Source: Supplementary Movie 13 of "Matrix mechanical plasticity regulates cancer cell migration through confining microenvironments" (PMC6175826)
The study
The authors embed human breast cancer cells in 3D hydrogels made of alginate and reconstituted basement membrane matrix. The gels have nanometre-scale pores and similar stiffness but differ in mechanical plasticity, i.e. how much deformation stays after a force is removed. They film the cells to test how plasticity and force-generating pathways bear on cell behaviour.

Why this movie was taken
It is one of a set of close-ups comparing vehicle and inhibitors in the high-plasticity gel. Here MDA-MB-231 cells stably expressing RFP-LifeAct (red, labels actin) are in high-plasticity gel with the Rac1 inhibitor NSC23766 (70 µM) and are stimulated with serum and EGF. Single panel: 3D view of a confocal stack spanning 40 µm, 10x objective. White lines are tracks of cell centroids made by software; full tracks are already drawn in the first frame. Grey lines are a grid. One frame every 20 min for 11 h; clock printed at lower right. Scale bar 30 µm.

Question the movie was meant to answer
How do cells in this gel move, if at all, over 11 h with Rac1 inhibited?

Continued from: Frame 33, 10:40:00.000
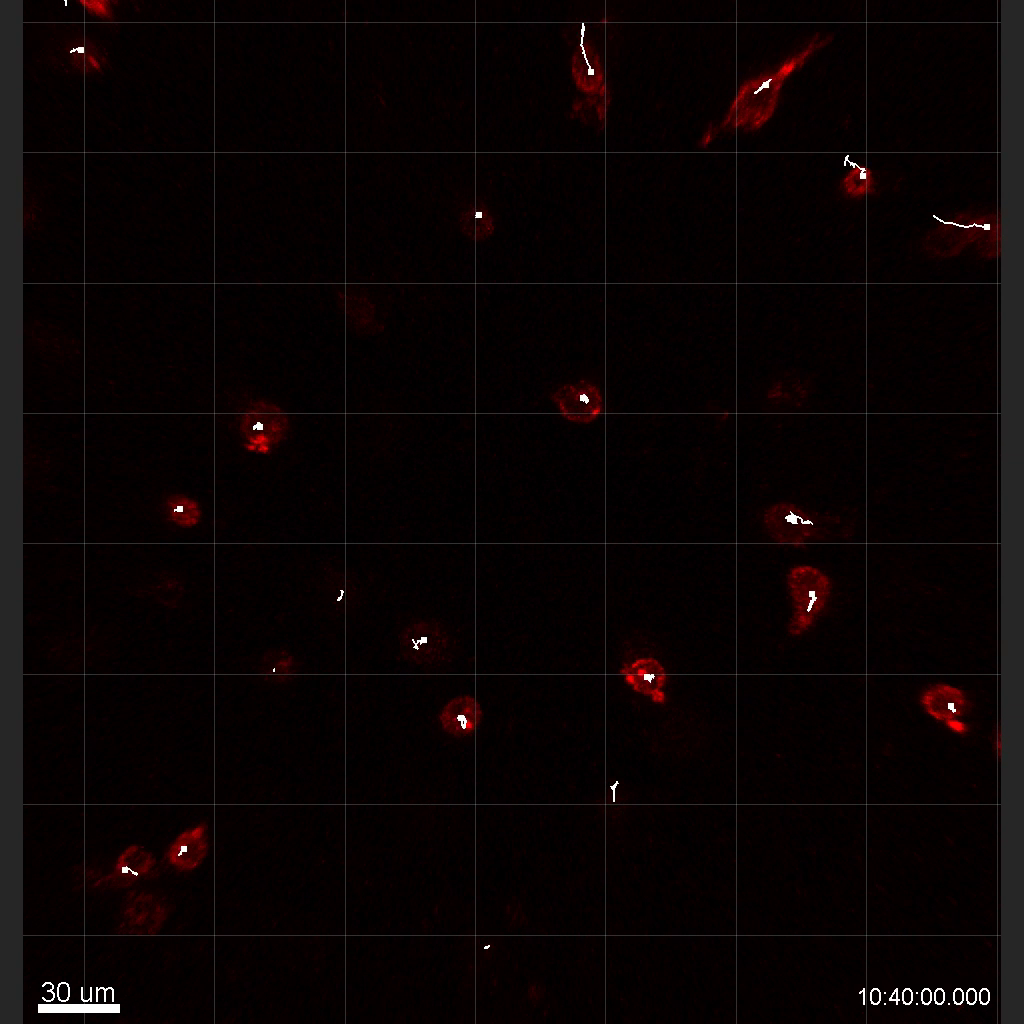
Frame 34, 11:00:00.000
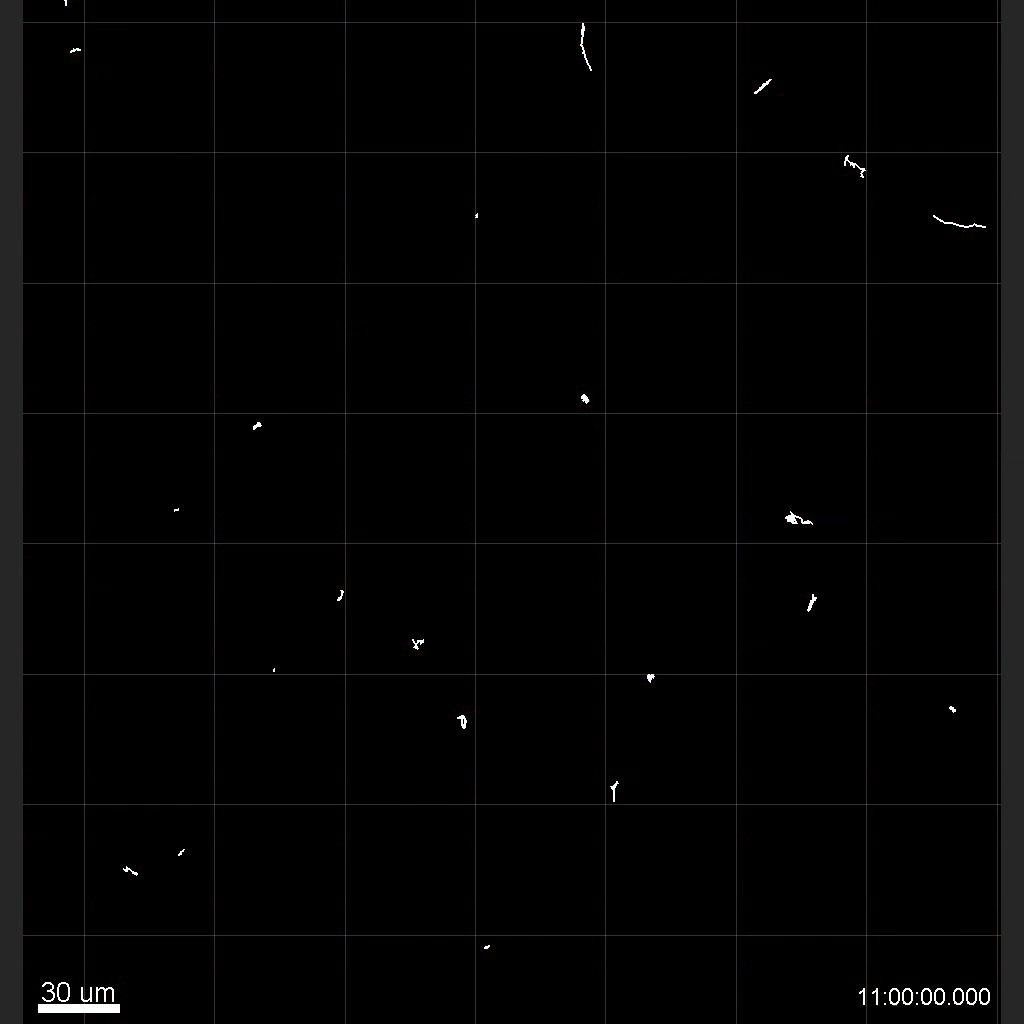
The cells' behaviour over these last 20 minutes cannot be read. LifeAct vanishes from every cell at once, along with the current-centroid markers, while the tracks remain. Death, bleaching or actin disassembly would hardly strike all cells so uniformly, so this frame almost certainly lacks image data. The longest tracks end where those cells' centroids lay at 10:40.

The tracks still summarise how the cells moved. Of about twenty, only two span roughly 18–20 µm, just under 2 µm per hour and little more than one cell diameter. Two thirds stay within about 5 µm, and about five span 6–10 µm, among them the spindle cell, whose repeated cycles leave a track only about 8 µm long. The averages hide timing: the cell that clearly carried its body forward barely moved before 5:00, then covered about 16 µm in under six hours, close to 3 µm per hour. With NSC23766, the cells therefore still polarise and protrude but rarely translocate. Perhaps Rac1-driven branched actin is needed to widen or hold an opening in the plastic gel, but incomplete inhibition and off-target effects (NSC23766 may also antagonise muscarinic receptors, PMC7154109) leave that unproven here.

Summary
These MDA-MB-231 cells sit in a gel whose pores are too small for their bodies, so they must digest it or force it open to move. From 0:00 most are round with cortical LifeAct, but several bear protrusions, so NSC23766 at this dose does not abolish actin-driven extension. The spindle cell extends and retracts along one line throughout, with short, dense fronts around 1:00, 3:00, 4:00, 6:00 and 9:40, and little net displacement. One round cell reuses a single site from the start: withdrawn by 0:40, out again at 2:00, withdrawn by 3:00, extended from 3:40 to about 6:00, and through another cycle by 8:20. A second round cell sends a thin process along one line at 3:40, 5:00–6:20, 8:00 and 9:00–9:40, each time withdrawing it. Shortening processes often brighten, probably because contraction compacts actin. One field-edge cell does translocate: its long process shortens from 3:40, a dense leading mass forms by 6:00, and its rear is pulled in by 10:00. The cells thus break symmetry but seldom turn protrusion into body advance. Rac1-dependent branched actin may normally help widen or hold an opening; that remains a guess. The 11:00 frame lacks cell signal and shows only tracks.

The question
Most cells stay in place while cycling protrusions. Of about twenty tracks, two thirds span about 5 µm or less, about five span 6–10 µm, and only two reach 18–20 µm, under 2 µm per hour overall. Frames 0:00, 5:00, 6:40, 8:20 and 10:00 show one of these bodies advancing, nearly all of it after 5:00 at close to 3 µm per hour. The other, beside a different field edge, is less convincing: by 10:00 its centroid marker lies ahead of the main body, whose rear has moved perhaps 6–8 µm. In the companion vehicle movie, cells also protrude and often move back and forth, but over the same 10 h 40 min the typical track spans about 13 µm, against about 4 µm here; later, one vehicle cell runs about 30 µm along an extended process in under 3 h. In-plane migration is thus slow and uncommon with the inhibitor, and less than with vehicle. One field per condition, no readout of Rac1 activity and little information about depth limit how far Rac1 itself can be held responsible.

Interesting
1. One cell keeps a dense LifeAct stub from 0:00 to at least 10:40 without advancing; in several frames a dark gap separates it from the cortex. It could be an invadopodium-like structure, a stalled protrusion or a detached fragment. I am sure it persists, unsure what it is. Cortactin and MT1-MMP staining, LifeAct FRAP and embedded beads would show its identity, turnover and force.

2. The spindle cell and at least two round cells extend repeatedly along earlier paths. The gel may keep a channel, or internal polarity may persist. Reuse is clear; its cause is not. Imaging labelled matrix, comparing low-plasticity gel and briefly depolymerising actin to erase polarity could separate these.

3. Three tracked cells fade and lose their markers by 6:40, while a tracked cell almost invisible at 0:00, and an untracked one beside a touching pair, become visible by 10:00. They may move in depth, or focus, gel position or reporter level may change. I have low confidence in migration. Deeper stacks with fixed beads and a nuclear label would test it.

